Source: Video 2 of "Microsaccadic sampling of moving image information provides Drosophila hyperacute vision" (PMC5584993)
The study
The authors combine intracellular recordings, high-speed microscopy, modelling and flight-simulator behaviour to study how the R1-R6 photoreceptors of the Drosophila compound eye sample light from moving scenes.

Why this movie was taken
It looks directly at photoreceptors outside the eye, to see whether light has any mechanical effect on them and whether their light-gated ion channels matter for it. Each panel is a side view of the R1-R8 photoreceptors of a single dissociated ommatidium (ex vivo), given a bright light flash (1 ms for the wild-type; a similar flash for the mutant). Top: wild-type. Bottom: trp/trpl null mutant, which has the normal phototransduction reactants but completely lacks the light-gated ion channels. The images are greyscale; no fluorescent marker is described. A clock in seconds is printed at the lower left (0 s in the first frame, 1.8 s in the last). Playback is slowed and down-sampled, and each clip is repeated three times, so the clock may restart. The exact flash time and the scale are not given.

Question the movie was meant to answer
Does anything change in the shape, size or position of the photoreceptors after a light flash, when, and is it the same in the two genotypes?

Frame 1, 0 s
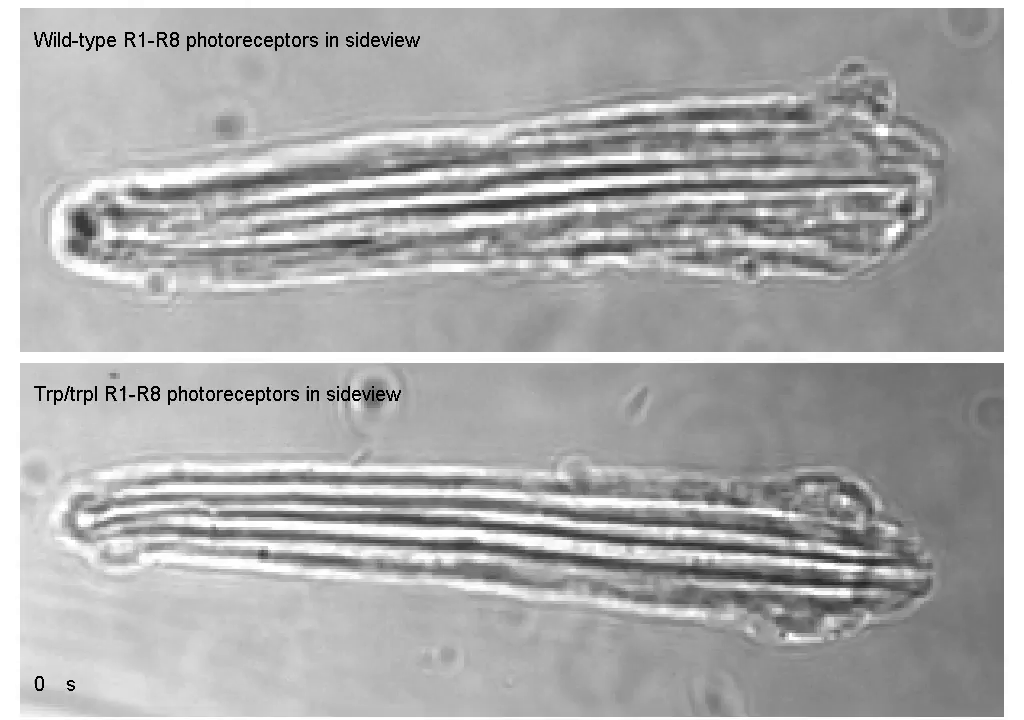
Each panel shows one isolated ommatidium, the bundle of R1-R8 photoreceptors that forms one unit of the fly's compound eye. Each cell carries a rhabdomere, a rod of tightly packed microvilli that guides and absorbs light. The lengthwise stripes in both bundles probably mark rhabdomeres and cell borders, made visible by differences in refractive index.

From other work, light-activated rhodopsin switches on Gq, which activates phospholipase C (PLC). PLC splits the membrane lipid PIP2, leaving diacylglycerol in the membrane and releasing IP3 and protons. TRP and TRPL channels then open, and Ca2+ and Na+ enter and depolarise the cell. The trp/trpl null keeps the steps up to PIP2 cleavage but lacks this current. Movement only in wild-type would point to ion influx, whereas movement in both would point to an earlier step, such as PIP2 loss shrinking the microvilli.

Both bundles are still elongated and largely intact, with continuous outlines and stripes running most of their length. Their ends are irregular and rounded in places, probably from dissociation, which also freed them from the tissue that would normally restrain movement. I take this as the baseline, presumably before the flash, but one frame cannot show whether a response has begun. The differences in shape between the bundles are not evidence of a genotype effect.

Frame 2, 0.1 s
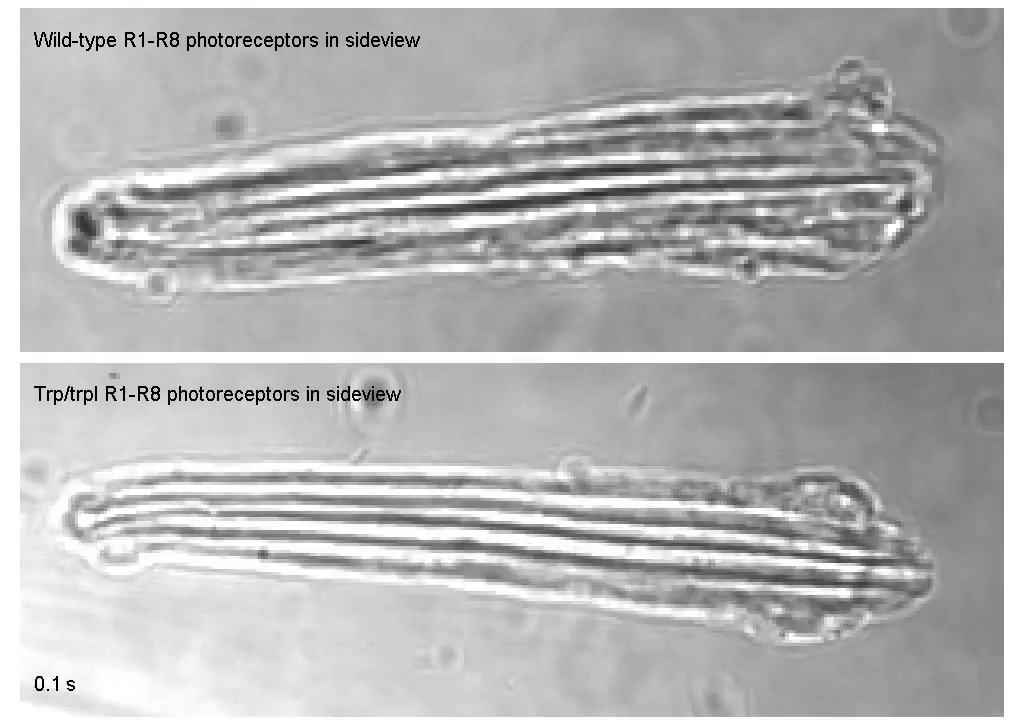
The wild-type bundle shortens by about 0.4% of its length, which is small but real: its narrow end and the rounded membrane at its broad end both move toward the middle, while nearby debris stays put. Opposite movements of the two ends mean contraction rather than drift. The broad end also swings sideways, by about 0.3% of bundle length, toward the side carrying a cluster of small vesicles, so the pull probably differs between the cells or one part of the bundle is anchored.

The trp/trpl bundle does not move at all, although its cells and background are brighter, probably with flash light. No such brightening shows in the wild-type panel, so its flash probably fell between the displayed frames.

PIP2 cleavage is a plausible cause of the wild-type movement: in other work, small contractions of dissociated fly photoreceptors were attributed to PIP2 cleavage in the microvillar membrane (PMC8894348). This interval cannot separate that from ion influx, nor show that the mutant lacks a response, because the two flashes may not be aligned in time.

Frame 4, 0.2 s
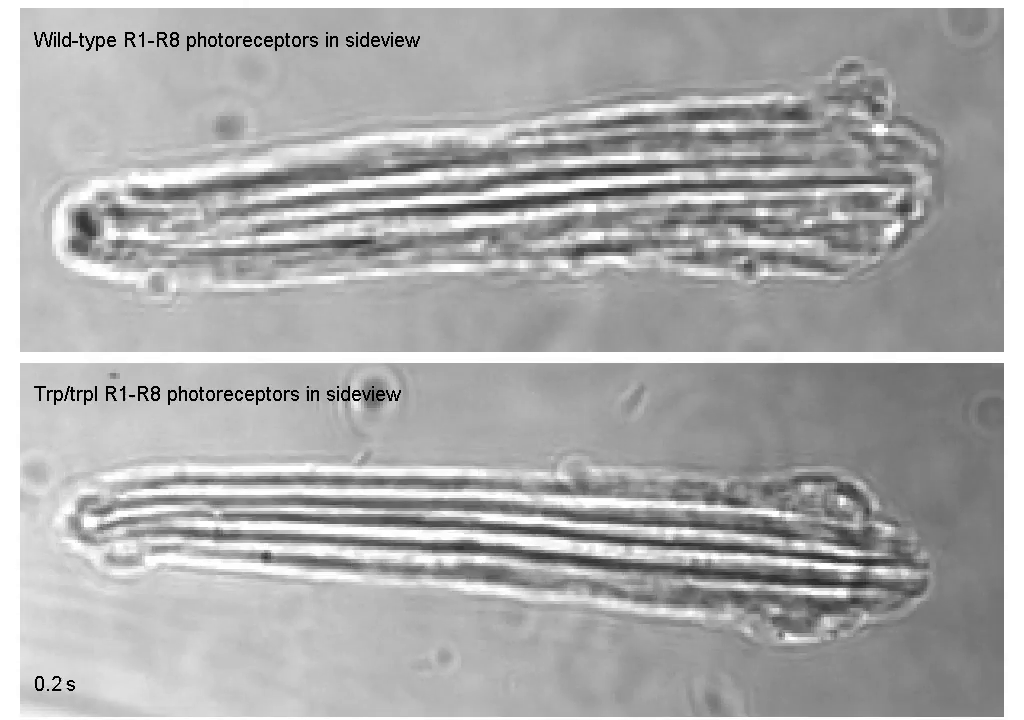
The trp/trpl bundle now shortens, although its photoreceptors lack the light-gated channels. Its narrow end and a nearby dark granule shift toward mid-length, and the opposite tip draws in by about two-thirds as much, while the mid-length bleb and fixed debris stay put. Inward movement from both ends is contraction rather than drift, by about 1.0% of bundle length. The narrow half also swings sideways, by about 0.25% of bundle length, toward the side carrying its bleb, as if the rhabdomeres pulled unequally or one region were anchored.

The brightness has fallen back, so if it was the flash, the movement followed within about 0.1 s. That favours a step before channel opening, probably PIP2 cleavage shrinking the microvillar membranes, whose small pulls add up along each rhabdomere. TRP/TRPL current is apparently not required, though these frames do not show PIP2 itself.

The wild-type bundle shortens no further, but its broad end swings most of the way back from its sideways excursion. That part of its movement therefore reverses quickly while the shortening stays. Different flash timing could explain the offset between genotypes.

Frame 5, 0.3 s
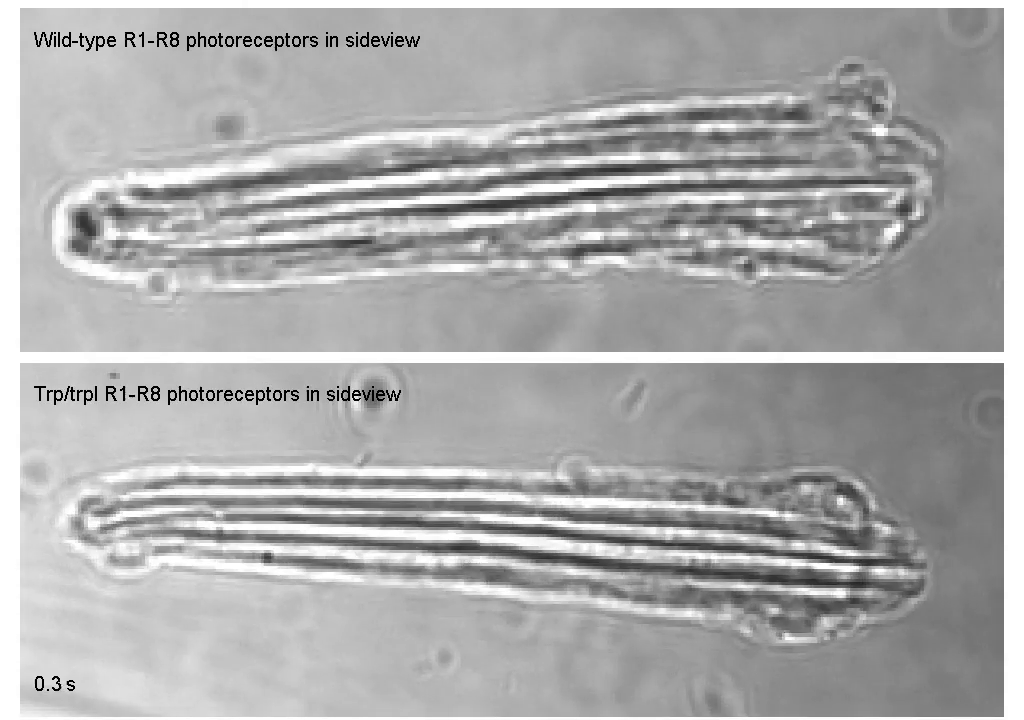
The trp/trpl photoreceptors keep shortening, which strengthens the case for a contraction that does not need the light-gated channels. The narrow end and the bleb beside it move further toward mid-length, the granule farther in moves less, and the opposite tip draws in as much as the narrow end. Displacement that grows toward both ends fits shortening spread along the rhabdomeres. The step adds about 0.6%, bringing the total to about 1.6%, and the narrow half swings further to the same side.

The brightening has passed, so the movement outlasts the presumed flash. PLC probably goes on cleaving PIP2 after the light ends, with slower mechanical settling a possible contributor. In other work, Ca2+ entering through TRP/TRPL restrains PLC, and photomechanical contractions are greatly enhanced in cells lacking both channels (PMC5472182).

The wild-type bundle keeps its shortened length, while its broad end finishes swinging back to its starting line. With only one bundle each and unknown flash times, the genotypes' timing cannot yet be compared.

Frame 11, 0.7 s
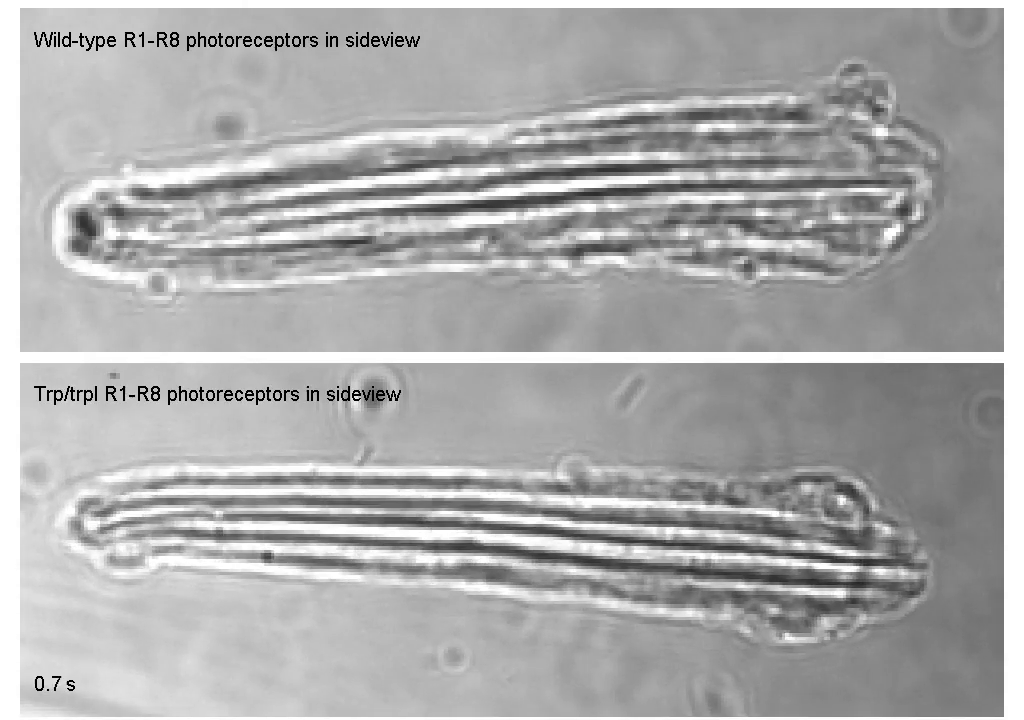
The trp/trpl photoreceptors reach their greatest shortening, about 1.7% of bundle length at 0.4-0.5 s, and then begin to lengthen again. By 0.7 s they have given back about a fifth: the narrow end, its bleb, the granule and the opposite tip all slide outward, leaving about 1.4%. The narrow half also starts to straighten, although the tip itself stays swung to one side. Loose particles nearby turn and wander without carrying the bundle along.

Rapid, partial recoil suggests that the pull on the rhabdomeres declines or that the stretched parts of the cells spring back. PIP2 resynthesis is an unlikely cause, because in other work it has a half-time of about 40 s in intact flies (PMC4712823). The shortening that remains could be the share set by lost PIP2, but the frames cannot separate this from friction or sticking to the dish.

The wild-type bundle keeps its shortening of about 0.4%, with no recoil. Its broad end, however, drifts sideways past its starting line, now away from the vesicle cluster. This slow bending could be the cells relaxing unequally or the freed end settling.

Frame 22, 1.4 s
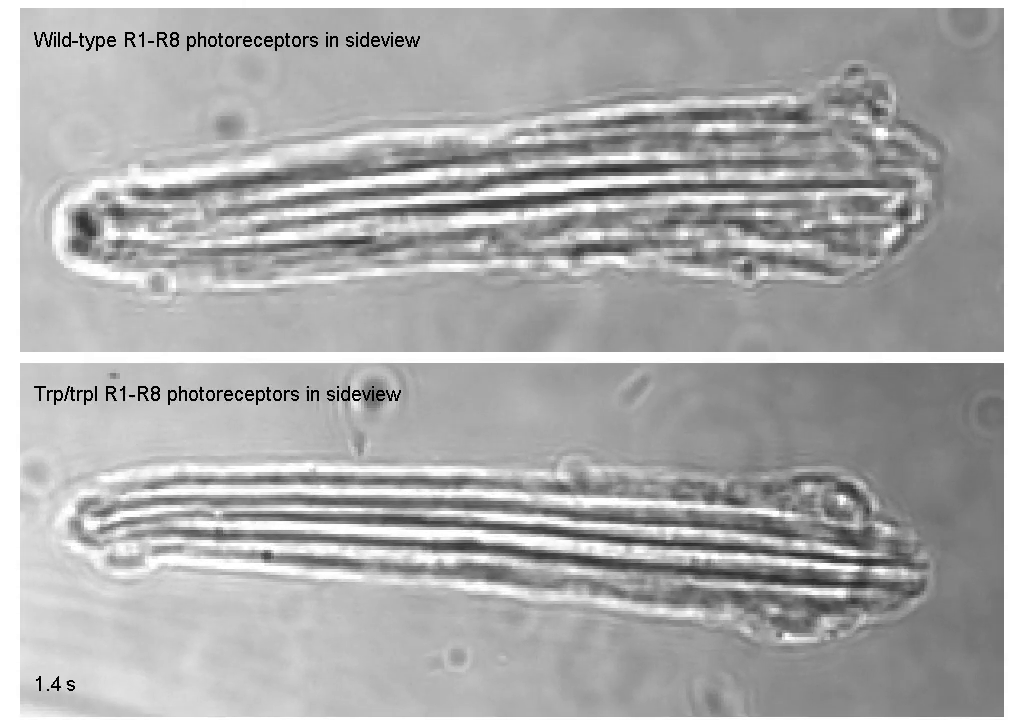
The trp/trpl photoreceptors relax only a little more, by about 0.1% of bundle length in 0.7 s, and remain about 1.3% shorter than at the start. Their two ends creep outward, and the region between the narrow end and mid-length continues to straighten, while the narrow tip stays deflected. The early recoil has therefore almost run out. Shortening that persists this long argues against brief flash heating, whose effect should fade as the heat spreads into the bath. It better fits a lasting change in the rhabdomeres, probably membrane lost through PIP2 cleavage and not yet rebuilt. Sticking to the dish could also hold the length.

The wild-type bundle holds its shortening of about 0.4% but is not still: its broad end keeps swinging away from the vesicle cluster until about 1.2 s, ending about 0.35% of bundle length beyond its starting line. Nearby debris does not move with it, so stage or fluid drift is unlikely. A slow movement after the fast shortening could reflect unequal relaxation among the cells, a delayed effect of ion and water entry, or mechanical settling, and the movie cannot tell these apart.

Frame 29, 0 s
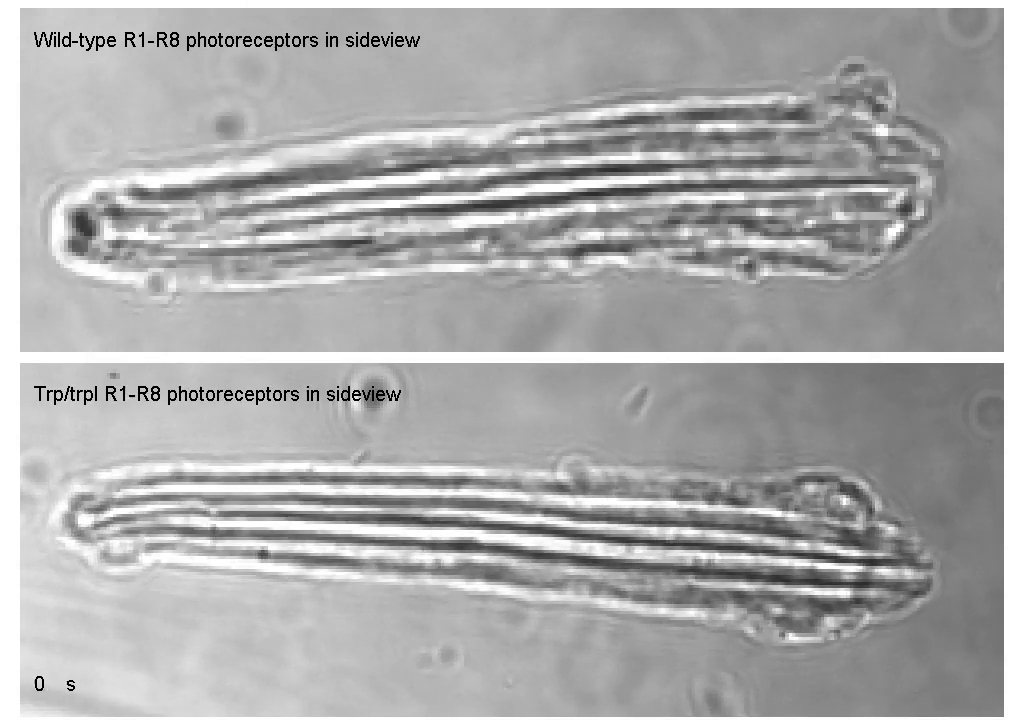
The trp/trpl photoreceptors stay shortened to the end of the recording at 1.8 s. Their apparent re-extension is the clip restarting, not recovery. It does allow a direct comparison with the starting state: at 0 s the narrow end, its bleb and the granule lie farther from mid-length and the opposite tip reaches farther out, while the mid-length bleb nearly matches. Net shortening is about 1.3% of bundle length, less than the 1.7% peak, because part of the contraction was given back.

The wild-type bundle is also longer at 0 s, by about 0.4%. This is small, but both ends contribute and nearby debris is unmoved. Its broad end also starts nearer the side carrying the vesicle cluster than it ends.

Movement in both genotypes would place the trigger before channel opening, consistent with PIP2 cleavage. The smaller wild-type change would fit Ca2+ entry restraining PLC, since in other work contractions are greatly enhanced in cells lacking both channels (PMC5472182). One bundle per genotype and possibly unequal flashes cannot establish that here.

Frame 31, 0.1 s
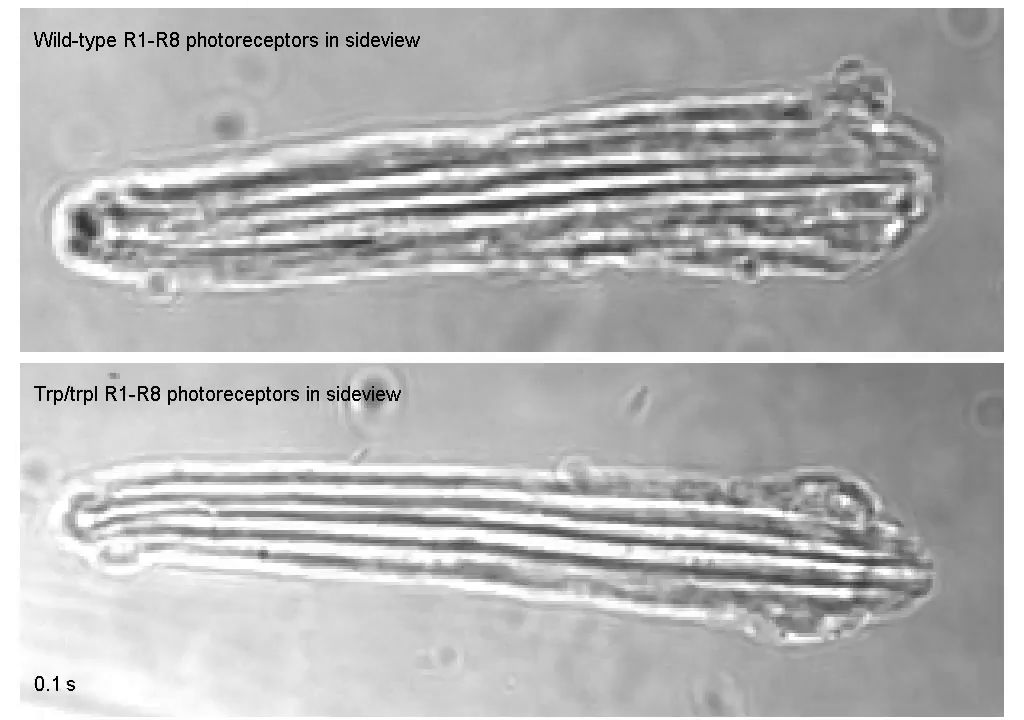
The wild-type photoreceptors shorten within the first 0.1 s. The small bleb beside the narrow end and the granule near the broad end move toward each other, and the rounded membrane at the broad end draws inward, while the out-of-focus debris stays put. The total is about 0.4% of bundle length. The broad end swings sideways at the same time, toward the vesicle cluster, so the contraction bends the bundle as well as shortening it. This is a replay, so it is not independent evidence.

The trp/trpl photoreceptors keep their length while the presumed flash brightens their panel: granule, blebs and tip hold position. Their shortening therefore follows the light rather than being an effect of glare, as expected if rhodopsin, Gq and PLC must act before enough PIP2 is lost to pull on the rhabdomeres. The wild-type's apparent lead probably reflects an earlier flash, too brief to be seen in these sampled frames, so it does not show that channels speed the response.

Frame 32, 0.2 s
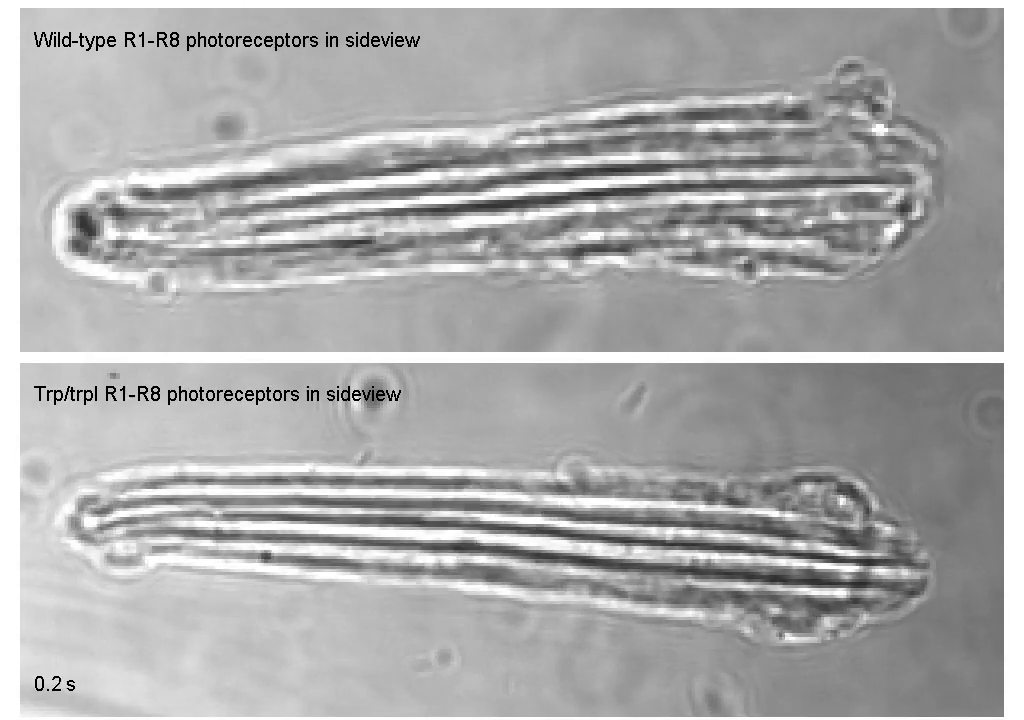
The trp/trpl photoreceptors shorten by about 1.0% as the presumed flash fades. The narrow end and its bleb move furthest toward mid-length, the granule farther in moves less, and the opposite tip draws in by about two-thirds as much as the narrow end, while the mid-length bleb stays nearly put. This graded pattern fits shortening summed along the rhabdomeres. A small rod of debris beside the bundle shifts toward mid-length too, but it is loose and wanders, so it is weak evidence for fluid dragged by the cells.

The narrow half also swings sideways, stripes and granule together. Rhabdomeres pulling unequally, or one region sticking to the dish, could bend the bundle this way.

Both movements occur without TRP/TRPL current, again favouring an upstream trigger, probably PIP2 cleavage in the microvilli. This is a replay, so it confirms the pattern but adds no new trial.

The wild-type bundle holds its length, but its broad end swings most of the way back toward its starting line, so in these cells the bending reverses while the shortening remains.

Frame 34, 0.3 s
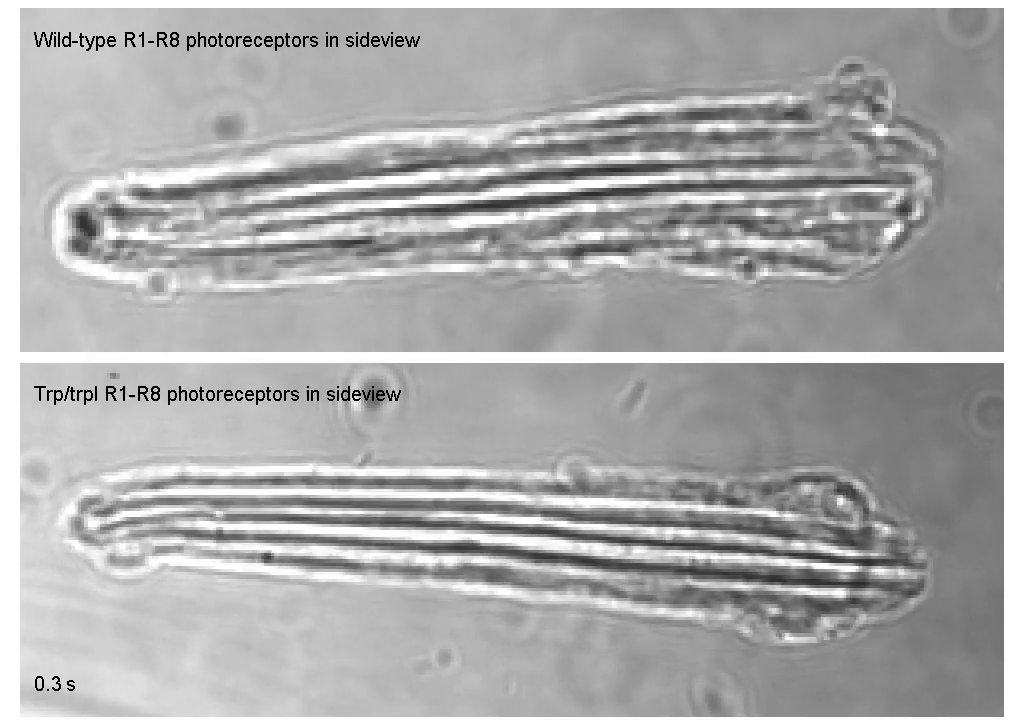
The trp/trpl photoreceptors are still contracting, though more slowly than in the previous 0.1 s: they shorten by another 0.5-0.6% of bundle length, to about 1.6% in all. The narrow end and the opposite tip move inward by similar amounts, and the granule moves less. The narrow half swings a little further to the same side, so the forces that shorten the rhabdomeres go on bending the bundle.

A fast phase followed by a slower one would fit a burst of PIP2 cleavage that is dying down as PLC switches off or its substrate runs low. Viscous drag and elastic resistance in the bundle could produce the same slowing, so this later movement need not mean PLC is still active.

The wild-type photoreceptors hold their length, while their broad end completes its sideways return to the starting line.

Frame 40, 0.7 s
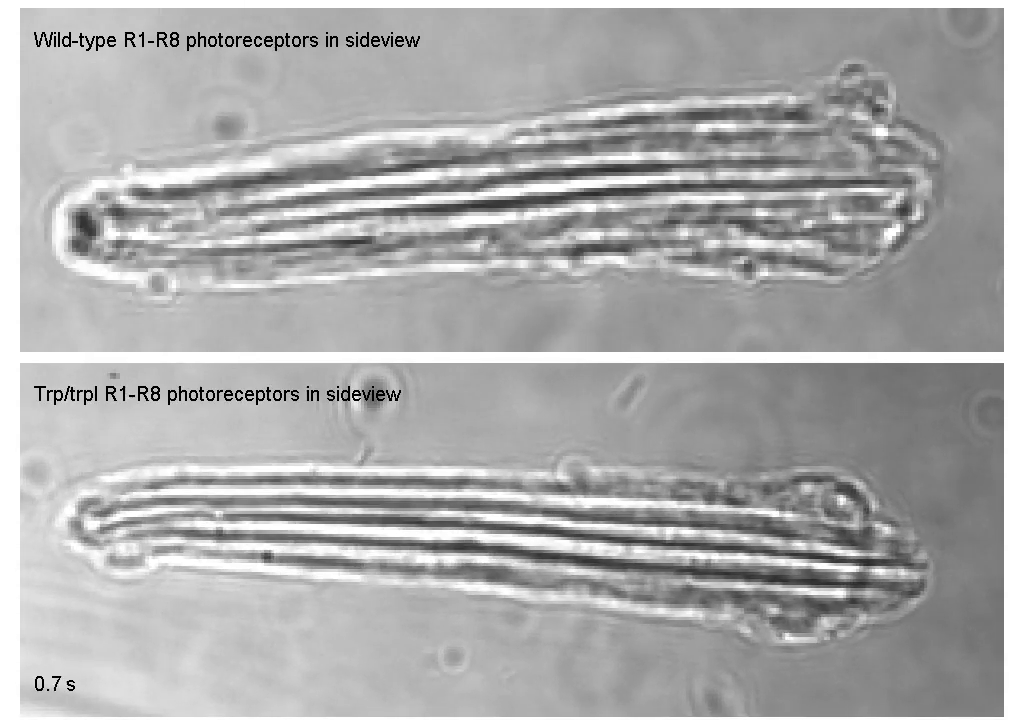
The trp/trpl photoreceptors finish contracting and then partly recoil. Shortening peaks at about 1.7% at 0.4-0.5 s; by 0.7 s both ends, the bleb and the granule have slid back outward, leaving about 1.4%. The narrow half begins to straighten too, while its tip remains swung to one side.

The quick recoil shows that the bundle can move outward on this time scale, so neither drag nor sticking holds it completely. What it does not give back has therefore probably become a shorter resting length, as expected if PIP2 lost from the microvilli has not been resynthesised. The part that springs back is more likely elastic, or a pull that has declined, than rebuilt PIP2. Partial adhesion could still hold the remainder.

The rod of debris beside the bundle turns and a particle farther off drifts in its own direction, so their motion does not explain the recoil of both ends.

The wild-type bundle holds its shortening, but its broad end goes on swinging slowly away from the vesicle cluster, past its starting line. This replay adds no new trial.

